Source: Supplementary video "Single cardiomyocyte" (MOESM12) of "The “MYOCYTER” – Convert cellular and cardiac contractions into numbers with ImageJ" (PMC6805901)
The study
The authors wrote free software that measures the contractions of heart cells and whole hearts from ordinary videos. It compares each frame with the next one ("speed") and with a reference frame, usually the resting state ("amplitude"). They tested it on artificial videos, isolated mouse cardiomyocytes, an exposed mouse heart and water flea hearts.

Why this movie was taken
It is a test video of a cardiomyocyte in vitro, used to compare ways of measuring movement over the whole frame or only inside the moving area. Transmitted light, grey scale, no fluorescent marker; no drug is mentioned for this video. Single panel, no clock or scale bar. The study's cell videos were recorded at 120 or 240 frames per second; the rate here is not stated, and about half of the file's frames are repeats. Not stated: whether the cell is neonatal (unpaced) or adult (paced at 1 Hz). More than one cell body seems visible despite the caption.

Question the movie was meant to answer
Which parts of the frame move, when, and how much does the picture change from its resting state over time?

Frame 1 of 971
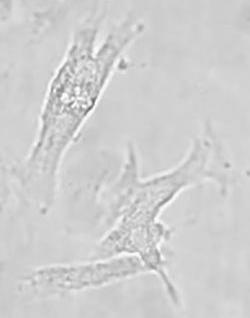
These are heart cells living flat on a culture surface, and at least one of them should be a cardiomyocyte, a cell that shortens each time its membrane fires. In cardiomyocytes generally, the action potential opens L-type calcium channels, that calcium releases more from the sarcoplasmic reticulum, and myosin pulls on actin until SERCA and the sodium-calcium exchanger clear the calcium and the cell relengthens. A spread cell anchored at its ends cannot shorten freely, so its pull should mostly shift its edges and contents.

The upper cell is a thick spindle, forked at one end and thinning into a flat sheet at the other. Its middle is packed with refractile granules, probably vesicles or lipid droplets with mitochondria around the nucleus, which will serve as natural markers of internal strain. Below it lie a branched cell with long processes and an elongated cell touching its base; either could be a myocyte or a fibroblast. These tapered, branched outlines suit neonatal cells, which often beat unpaced, better than brick-shaped adult myocytes, though that is an inference.

No striations are resolved, and one frame cannot show whether any cell is relaxed or contracting. The movie will reveal which cells generate force, and whether neighbours are merely pulled along.

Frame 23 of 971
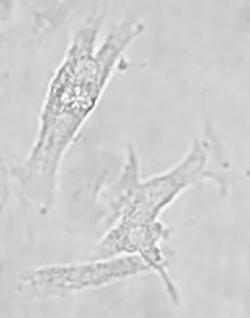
The branched cell contracts, so it is a cardiomyocyte. It rests through about the first 16 frames, a usable relaxed reference, then begins to shorten by frame 19 and is near its peak at frame 23. Its lower lobe draws up toward the cell body and becomes compact and darker, while the granules on its far arm shift inward by about a third as much. Both ends moving toward the middle points to active shortening along the long axis rather than drift.

The tip of the thin tail moves far less than the lobe, probably because adhesions hold it, so the tail is likely drawn out as the lobe retreats. The sudden onset after a quiet phase fits calcium release reaching myofilaments across the cell, though no calcium is measured.

The upper granular cell stays still up to this point, which does not yet tell a resting myocyte from a fibroblast. The elongated neighbour is tugged very slightly at the end that touches the lobe, by less than a tenth of the lobe's travel, and shows no shortening of its own.

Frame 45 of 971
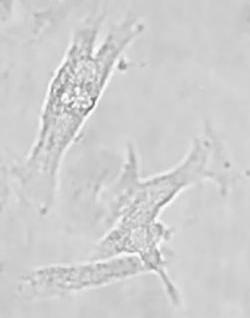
The branched cardiomyocyte relaxes while the upper spindle cell fires its own beat, so both are contractile and they are out of step. The branched cell's lobe, compact and dark at frame 23, is about half recovered by frame 29 and largely restored by frame 34, and the far-arm granules move back outward with it. The return takes longer than the shortening, as is usual.

The upper cell begins to shorten near frame 30, just as the branched cell is letting go. Its two ends draw toward the granule-packed middle, which barely moves, and the contraction peaks near frame 37, shortening the cell axis by roughly 5%. It is most of the way back at frame 45. Symmetric inward motion of both ends is active shortening along the cell and cannot be passive dragging by the branched cell, which is relaxing at that moment. The upper cell is therefore a cardiomyocyte too.

In cardiomyocytes generally, SERCA and the sodium-calcium exchanger lower calcium, crossbridges detach, and elastic recoil relengthens the cell. In the branched cell, the anchored tail probably helps pull the lobe back. The elongated neighbour shows no beat.

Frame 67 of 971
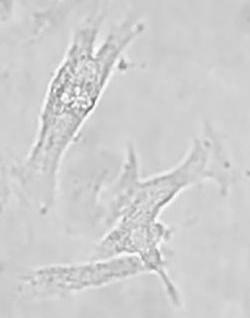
Both cardiomyocytes are at rest for most of this interval. The upper cell finishes relaxing by about frame 49, and its granules then hold their positions. The branched cell has been close to its resting shape since about frame 34, so its pause already outlasts the beat itself, and at least some 48 frames separate the last onset from the next.

The branched cell's lobe still creeps outward by a few per cent of the beat's travel between frames 45 and 67, a slow tail on relaxation. This could reflect the last calcium being cleared, or slow viscoelastic recoil of the lobe and stretched tail; the movie cannot tell them apart. The contraction was otherwise reversible, and the adhesions probably did not slip.

In resting cardiomyocytes generally, cytosolic calcium stays low, few crossbridges cycle, and the sarcoplasmic reticulum is reloaded for the next release. The two cells fired about 12 frames apart, so if a single pacing pulse drove both, it did so with very different delays; separate spontaneous pacemaking is simpler. The elongated neighbour is still.

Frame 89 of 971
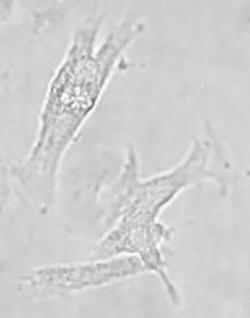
The branched cardiomyocyte stays relaxed, and none of the three cells visibly contracts between frames 67 and 89. Its lobe, the granules around the probable nucleus and the root of the tail hold their places, so the pause since about frame 34 now lasts some 55 frames, roughly three times as long as the beat. At least 70 frames therefore separate this beat's onset from the next.

Such a long quiet phase suggests a slow rhythm in which calcium clearance and relaxation finish well before the next trigger, with no after-contraction of the kind that spontaneous calcium release can cause in other cardiomyocytes. A small local release could still go unseen without a calcium dye. The steady shape also means that resting tension and adhesion are balanced, so these frames remain a sound zero for amplitude.

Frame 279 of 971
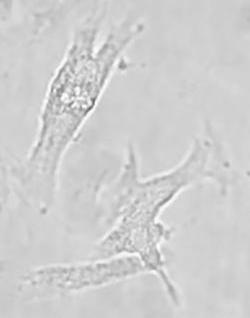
The two cardiomyocytes keep beating on separate clocks. The upper cell contracts near frames 127 and 201, while the branched cell contracts once, near frame 147, well after the upper cell's first beat has ended. The branched cell's pause since its first beat was about 124 frames, against gaps of 90 and 74 frames between the upper cell's beats, so the two do not share one trigger.

The upper cell's beat at 201 is weaker, by about a quarter, and builds more slowly than the one before. It follows the shortest gap so far, so the sarcoplasmic reticulum or its release channels may not have fully recovered, but less synchronous release inside the cell would also give a slow, small contraction.

Both cells relax completely each time. From about frame 215 to 279 neither moves, and the branched cell's lobe, tail root and far arm match frame 89, so calcium clearance and elastic recoil probably finish well within each pause and the adhesions hold. The elongated neighbour only follows the lobe slightly at the end they share, and shows no beat of its own, which fits a fibroblast or a quiescent myocyte.

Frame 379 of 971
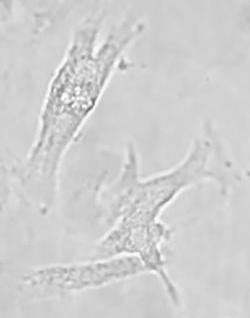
The branched cardiomyocyte fires twice in close succession, near frames 293 and 329, with an upper-cell beat near 319 in between. Each branched beat draws the lower lobe and tail root toward the cell body and is about half recovered some 6 frames after its peak, so the mechanism of shortening and recoil is unchanged while the rhythm is not: this 36-frame gap follows pauses of 124 and 146 frames.

The second beat of the pair is smaller, with about a fifth less lobe travel than the first. In cardiomyocytes generally, calcium release needs time to recover after each beat, through channel refractoriness and reloading of the store, so an early beat tends to be weaker; calcium is not measured here.

The branched cell's second beat starts about 12 frames after the upper cell's, while the upper cell is relaxing. That order could mean the upper cell helped trigger it, but the branched beat at 293 arose with the upper cell at rest, so the branched cell can fire by itself. By frame 379 both cells are relaxed. The elongated neighbour still shows no beat of its own.

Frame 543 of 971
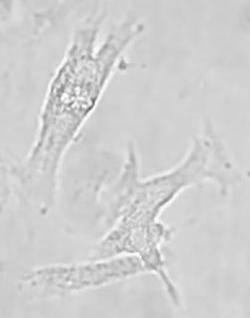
The branched cardiomyocyte produces another close pair of beats, near frames 405 and 435, then falls quiet for the rest of the interval. The second comes only 30 frames after the first, the shortest gap yet, when the lobe is nearly but not quite back at resting length, and it moves the lobe about a quarter less. This repeats the pattern of the 293 and 329 pair and strengthens the idea that contraction has not fully recovered after a short gap. The resting length itself is also slightly shorter after a brief pause, which accounts for part of the difference.

The upper cell beats near 397 and 485. Its first beat again precedes a branched beat, with onsets about 10 frames apart, close to the delay of the previous pair. Yet the branched beat at 435 and the upper beat at 485 each occur alone, so any coupling between the cells is intermittent at best.

The branched cell's irregular spacing argues against steady pacing, and the upper cell keeps a much more even rhythm in the same medium. After 485 both cells relax fully, and by frame 543 they match their earlier rest. The elongated neighbour is still apart from a slight tug at its touching end.

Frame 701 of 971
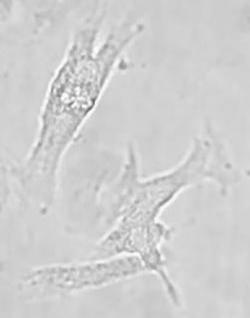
The branched cardiomyocyte contracts near frame 637 after a pause of about 200 frames, its longest so far, and this is its largest beat: the lobe travels about 3 units for every 2 to 2.6 in the earlier beats. During the pause the lobe had crept slowly outward to its longest resting position, so the cell starts the beat more stretched and probably with a fuller calcium store; either would favour a bigger contraction.

This beat also begins in two steps. From about frame 623 to 629 the body and lobe slide slightly sideways while the upper and elongated cells stay put, and only then does the lobe shorten. A local activation in one part of the cell that pulls on the rest before the full beat would explain it, but this is a guess from one event.

The upper cell beats near 563 and 657, each time without a branched beat close behind, which shows again that the branched cell does not follow it one for one. Its gaps of 78 and 94 frames stay within its usual range. Both cells are relaxed at frame 701. The elongated neighbour shows no beat, only a small pull at its touching end at 637.

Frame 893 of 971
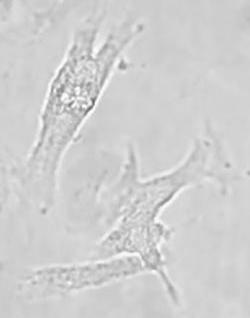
The upper cardiomyocyte keeps its fairly even rhythm, beating near frames 751 and 833, while the branched one stays silent for about 206 frames and then contracts near frame 843. As before, the branched cell's lobe draws up to the body and the tail root follows, and the relaxation is nearly complete by about 860.

The branched beat starts about 12 frames after the upper cell's beat at 833 begins. The same short delay preceded the branched beats at 329 and 405, so an upper-cell beat may sometimes bring the branched cell to threshold, through a weak electrical contact or through the pull of one cell on the other. The upper cell's beat at 751 raised no response, however, and a few matching delays could still be chance.

By frame 893 both cells are at rest and match frame 701, so each activation is still followed by full relaxation and the adhesions balance resting tension. A long silence without any shortening means that the branched cell's own trigger is unreliable, whereas its contractile machinery responds normally once fired. The elongated neighbour still shows no beat of its own.

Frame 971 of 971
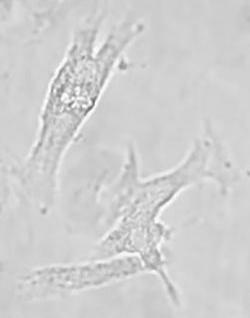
Both cardiomyocytes fire once more and end the movie relaxed. The upper cell contracts near frame 913 and the branched cell near 923, with the branched onset again about 12 frames behind. The pair repeats the order seen at 833 and 843, which makes occasional triggering from the upper to the branched cell more plausible, though branched beats such as those at 293 and 637 came with the upper cell at rest.

The branched cell's last gap is about 80 frames after pauses of more than 200, so its rhythm stays irregular to the end, while the upper cell's gaps remain near 80 to 90 frames. Steady pacing that captured both cells would not give this; two separate spontaneous rhythms, perhaps weakly linked, would.

From about frame 940 to 971 neither cell moves, and both match their shape at the start, so repeated contraction left no visible residual shortening or lost adhesion. Calcium clearance and elastic recoil were probably complete after each beat. The elongated neighbour never beats. Visible force thus comes from two cells, so a whole-frame amplitude would mix their two rhythms as well as dilute them with still surroundings.

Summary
Two cells generate force. The branched cell beats nine times, near frames 23, 147, 293, 329, 405, 435, 637, 843 and 923, and the spindle-shaped upper cell eleven times, near 37, 127, 201, 319, 397, 485, 563, 657, 751, 833 and 913. In the branched cell the lower lobe and tail root draw toward the body and the far arm moves in less. In the upper cell both ends converge on the granular middle, shortening its axis by roughly 3 to 5%. In cardiomyocytes generally, calcium release drives crossbridge cycling, and calcium clearance plus elastic recoil restores length; calcium was not measured here.

The rhythms differ. The upper cell's gaps are 74 to 118 frames (variation about 15% of the mean); the branched cell's are 30 to 206 (about 60%). Each beat shortens faster than it relaxes and returns to rest, apart from a slow outward creep of the branched lobe over the following pause, about a tenth of the beat's travel or a little more. The elongated neighbour has no beat of its own; its end touching the lobe is pulled along by less than about a tenth of the lobe's travel.

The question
Largely answered. The moving areas are the whole upper cell between its anchored ends and the branched cell, most of all its lower lobe. Each beat lasts about 10 to 14 file frames at half height, and between beats change falls to the noise level. Against the first frames, the mean difference over the whole frame rises from about 1.2 grey levels at rest by only 0.3 to 0.5 during the first three branched beats, while a box around that cell rises from about 1.5 by 1.7 to 1.9. Upper-cell beats add 0.5 to 0.9 to the whole frame and 2.4 to 3.6 in their own box. A whole-frame trace therefore blends two rhythms, and the four pairs peaking 8 to 10 frames apart run together, so measuring inside one cell matters for counting as well as for size. The whole-frame resting level also drifts up by about 0.2 by the end. The unknown frame rate prevents true speeds.

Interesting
1. Two cells in one dish beat out of step, and one is very irregular. This makes steady pacing of both unlikely and fits spontaneous firing. Isolated mouse cardiomyocytes in culture have widely scattered beat intervals (PMC8178324), and two neighbouring myocytes can beat independently until they couple (PMC517946). I am confident of the independence, less so of cell age, since branched, spontaneously beating cells also arise from adult ventricles (PMC9313223). Voltage dyes with and without pacing would test it.

2. Four of the nine branched beats (329, 405, 843, 923) start 10 to 12 frames after an upper-cell beat. Occasional triggering through a weak electrical or mechanical link is possible, but shuffling the beat times gives a similar cluster in about 4 to 7% of cases, so confidence is low. A gap-junction blocker, dye transfer and a longer recording would test it.

3. Branched beats after short gaps (329, 435) move the lobe about 1.9 to 2.0 pixels, against 2.4 to 3.0 after gaps of 76 frames or more. Incomplete recovery of calcium release, from channel refractoriness or store loading (both cause beat-to-beat changes in a rabbit myocyte model, PMC3563653), would explain this, and so in part would the slightly shorter resting length after a short pause. Confidence is moderate for the pattern and low for the cause. Paired stimuli with calcium imaging, plus caffeine, would separate them.

